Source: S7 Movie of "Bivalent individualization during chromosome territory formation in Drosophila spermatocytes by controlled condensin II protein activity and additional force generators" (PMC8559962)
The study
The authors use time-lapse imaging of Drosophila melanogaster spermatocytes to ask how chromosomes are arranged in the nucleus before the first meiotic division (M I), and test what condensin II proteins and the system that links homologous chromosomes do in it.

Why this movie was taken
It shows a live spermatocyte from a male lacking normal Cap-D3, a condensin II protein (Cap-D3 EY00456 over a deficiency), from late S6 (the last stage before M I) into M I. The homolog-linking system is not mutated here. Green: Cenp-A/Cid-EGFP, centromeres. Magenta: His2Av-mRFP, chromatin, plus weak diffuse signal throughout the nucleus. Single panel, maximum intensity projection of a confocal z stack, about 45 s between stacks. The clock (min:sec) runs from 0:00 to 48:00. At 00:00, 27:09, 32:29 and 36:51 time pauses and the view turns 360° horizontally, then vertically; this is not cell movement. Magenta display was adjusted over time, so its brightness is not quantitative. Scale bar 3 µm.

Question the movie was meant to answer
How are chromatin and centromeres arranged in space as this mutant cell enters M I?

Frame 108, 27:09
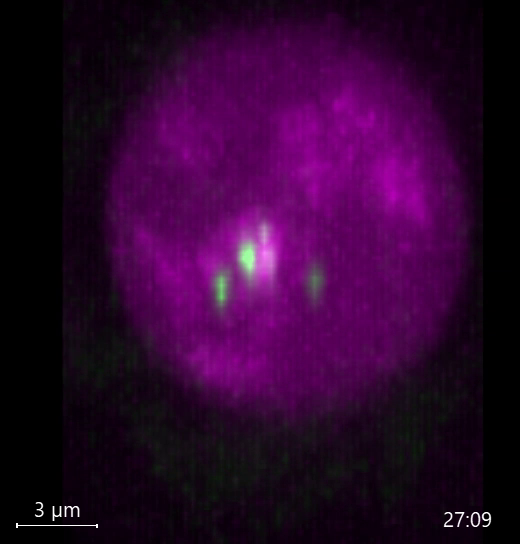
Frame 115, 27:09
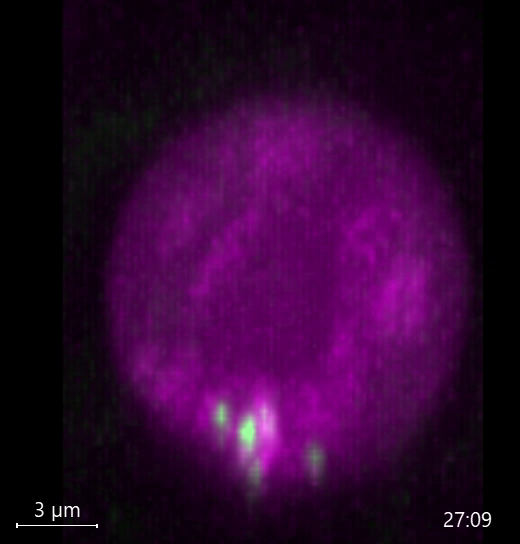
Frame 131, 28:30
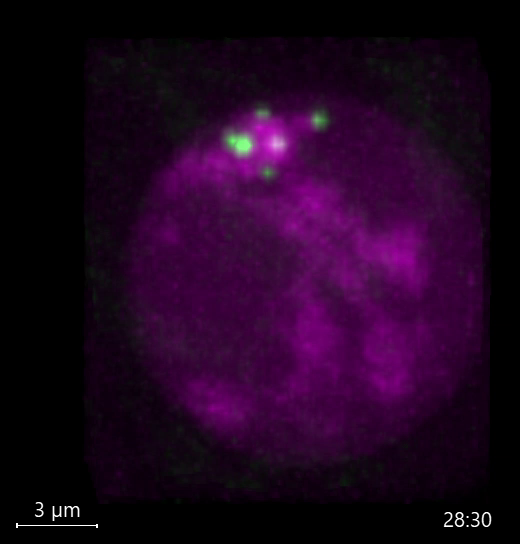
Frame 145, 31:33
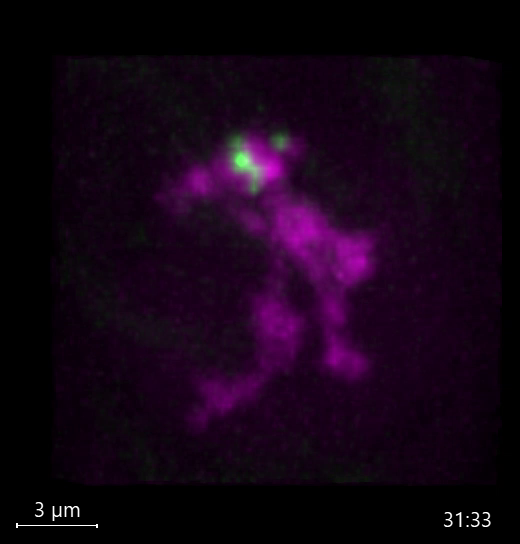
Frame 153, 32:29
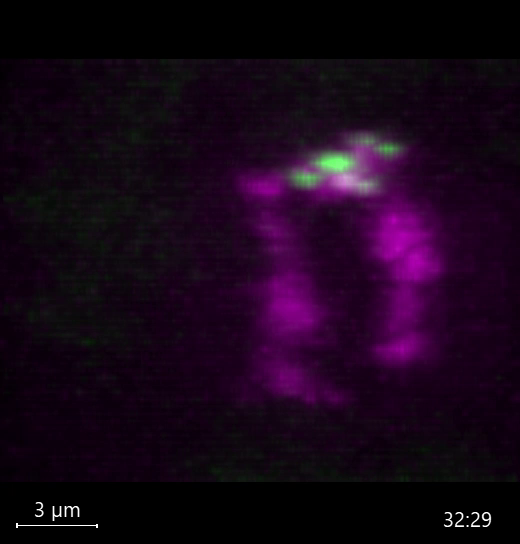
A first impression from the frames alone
Chromosomes look Rabl-like: centromeres at one pole, arms run side by side to the other and condense in that layout. In the turned views at 27:09 all resolved Cid foci sit in one cap at the nuclear edge. His2Av runs as bands from that cap along the periphery around a dim core. At 28:30-32:29 the chromatin condenses into two roughly parallel cords of about 6 and 8 µm, both starting at the cap and pointing away from it. The notes read this as failed separation at a residual chromocenter. The wider pattern is a polarised nucleus in which condensation seems to preserve a prior centromere-to-arm axis. Loss of condensin II is known in other cells to favour centromere clustering and Rabl-like organisation. The proposal that spermatocytes normally use condensin II to erase this polarity while forming territories is inference. One alternative is that clustered centromeres alone force the arms to radiate from one point.

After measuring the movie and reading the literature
Mutant chromosomes hang from one off-centre centromere cluster
In one fly sperm-precursor cell lacking the condensin II protein Cap-D3, all resolved centromeres sit at one edge of the nucleus and the chromatin reaches from there to the far side, but whether the chromosome ends lie opposite was not tested, and the authors already print this cell and propose most of the idea.

The claim that these nuclei are Rabl-like needs telomeres or distal arms seen opposite the centromeres in mutants. None of the movies opened shows that, so it is untested. A substitute test, pole-to-pole texture on the nuclear shell, did not support it (56th and 44th percentile of random axes), although the same test responds to synthetic bands, with modest power for two.

A spermatocyte normally parks its large chromosome pairs in separate territories before the first meiotic division. The first reader proposed that without Cap-D3 the nucleus keeps centromeres at one pole with arms running to the other, and that condensation fixes this layout.

Part of this is there. In the one cell I could rebuild in 3D, 6 of 6 resolved centromere foci at 27:09 lie within 20 degrees of one direction from the nuclear centre. Chromatin runs from that cap around the shell. As it condenses, 92-95% lies inward of the cap, against 61-68% for a uniform disc, and two cords are plain by 32:29. But before condensation the two main streams leave the cap on almost opposite sides, and one cord joins the cap only at lower thresholds.

Across movies, one cell each, an off-centre centromere cluster is seen in 4 of 4 mutant cells and 0 of 1 control. Chromatin lies clearly inward of it in 3 of 4; the Cap-H2 cell, S4, starts at chance. Parallel cords appear in 1 of 4.

The best explanation, inferred, is that the chromocenter is not taken apart in these mutants, so poorly compacted arms stay tethered at one point and spread along the envelope. An edge cluster alone would also place much of the chromatin inward.

The source paper, the only one I opened, covers most of this. Fig 5D shows what by look and timing is this cell, cords included. The text describes persistent centromere clusters and arms 'dramatically extended all along the NE'. S9 Fig starts from a Rabl-like nucleus that condensin II then helps convert to territories. I did not find a statement that the Rabl axis lasts to M I in mutants; Figs 1-3 and 6-8 and several supplements were not opened. A 2025 abstract reports that the Rabl-to-territory shift in animal embryos does not significantly track condensin II expression.

Verdict: a real pattern in this cell, partly repeated, and printed and largely explained in the source. The stronger reading needs telomere labels in mutants.

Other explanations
1. Preserved Rabl polarity from the last gonial anaphase, telomeres at the far pole. FOR: the S9 scheme places a Rabl-like state at S1; chromatin reaches 130-150 degrees from the cap in S7. AGAINST: 0 mutant movies with telomeres; texture test at the 56th and 44th percentile; S4 early. About 0.2. Tethering could be how it is preserved.
2. Pure geometry: an edge cluster puts most chromatin inward. It predicts 48-68% for a uniform disc, which fits S4 early but not the excess in S5, S6 and S7. A shell-shaped chromatin null was not run in the other movies. About 0.15.
3. Display artefact: turns, changed magenta gain, axial blur. Unlikely for the cap and cords, which persist through rotation and time; blur may broaden the distal belt. About 0.05.
Separate question: are the two cords single bivalents? Untestable without chromosome marks.

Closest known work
- PMC8559962 (source; the only paper opened): same cell, persistent centromere cluster, arms along the envelope, and a Rabl-like start acted on by condensin II. Left as new: a 3D measure of centromere-cap polarity in 1 cell and the untested idea that the S1 axis lasts to M I.
Abstracts only, not opened:
- PMC2562520 (2008): Cap-H2 and Cap-D3 are needed for spermatocyte territories; mutant chromatin described as dispersed.
- PMC3431300 (2012): condensin II compacts interphase chromosomes axially and disperses pericentric heterochromatin.
- PMC6042687 (2018): condensin II partitions chromosomes in fly nuclei.
- PMC12532108 (2025): Rabl-like to territory shift in animal development, not significantly correlated with condensin II expression.
The 24-species Hi-C study cited by the source did not come up in my searches.

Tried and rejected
- Meridional texture test as support for Rabl: no signal at 27:09 or 32:29; synthetic bands gave one, with modest power for two bands. Unmasked values (0.079, 0.128) include the cap itself and were not used.
- Separate 3D cord lengths by threshold: cap and cords are one object up to threshold 60 and fragment at 75.
- Shell brightness by polar angle: 82 at 60-80 degrees rising to 90 at 140-180; small, and axial blur could partly cause it.
- S6 Cid counts: inflated by false peaks and UNO; number not used.
- NOT RUN: telomere-to-centromere axis (no mutant telomere movie); tracing each cord back in raw stacks (not available); 3D rebuild of S4-S6 (no turns in the frames viewed).

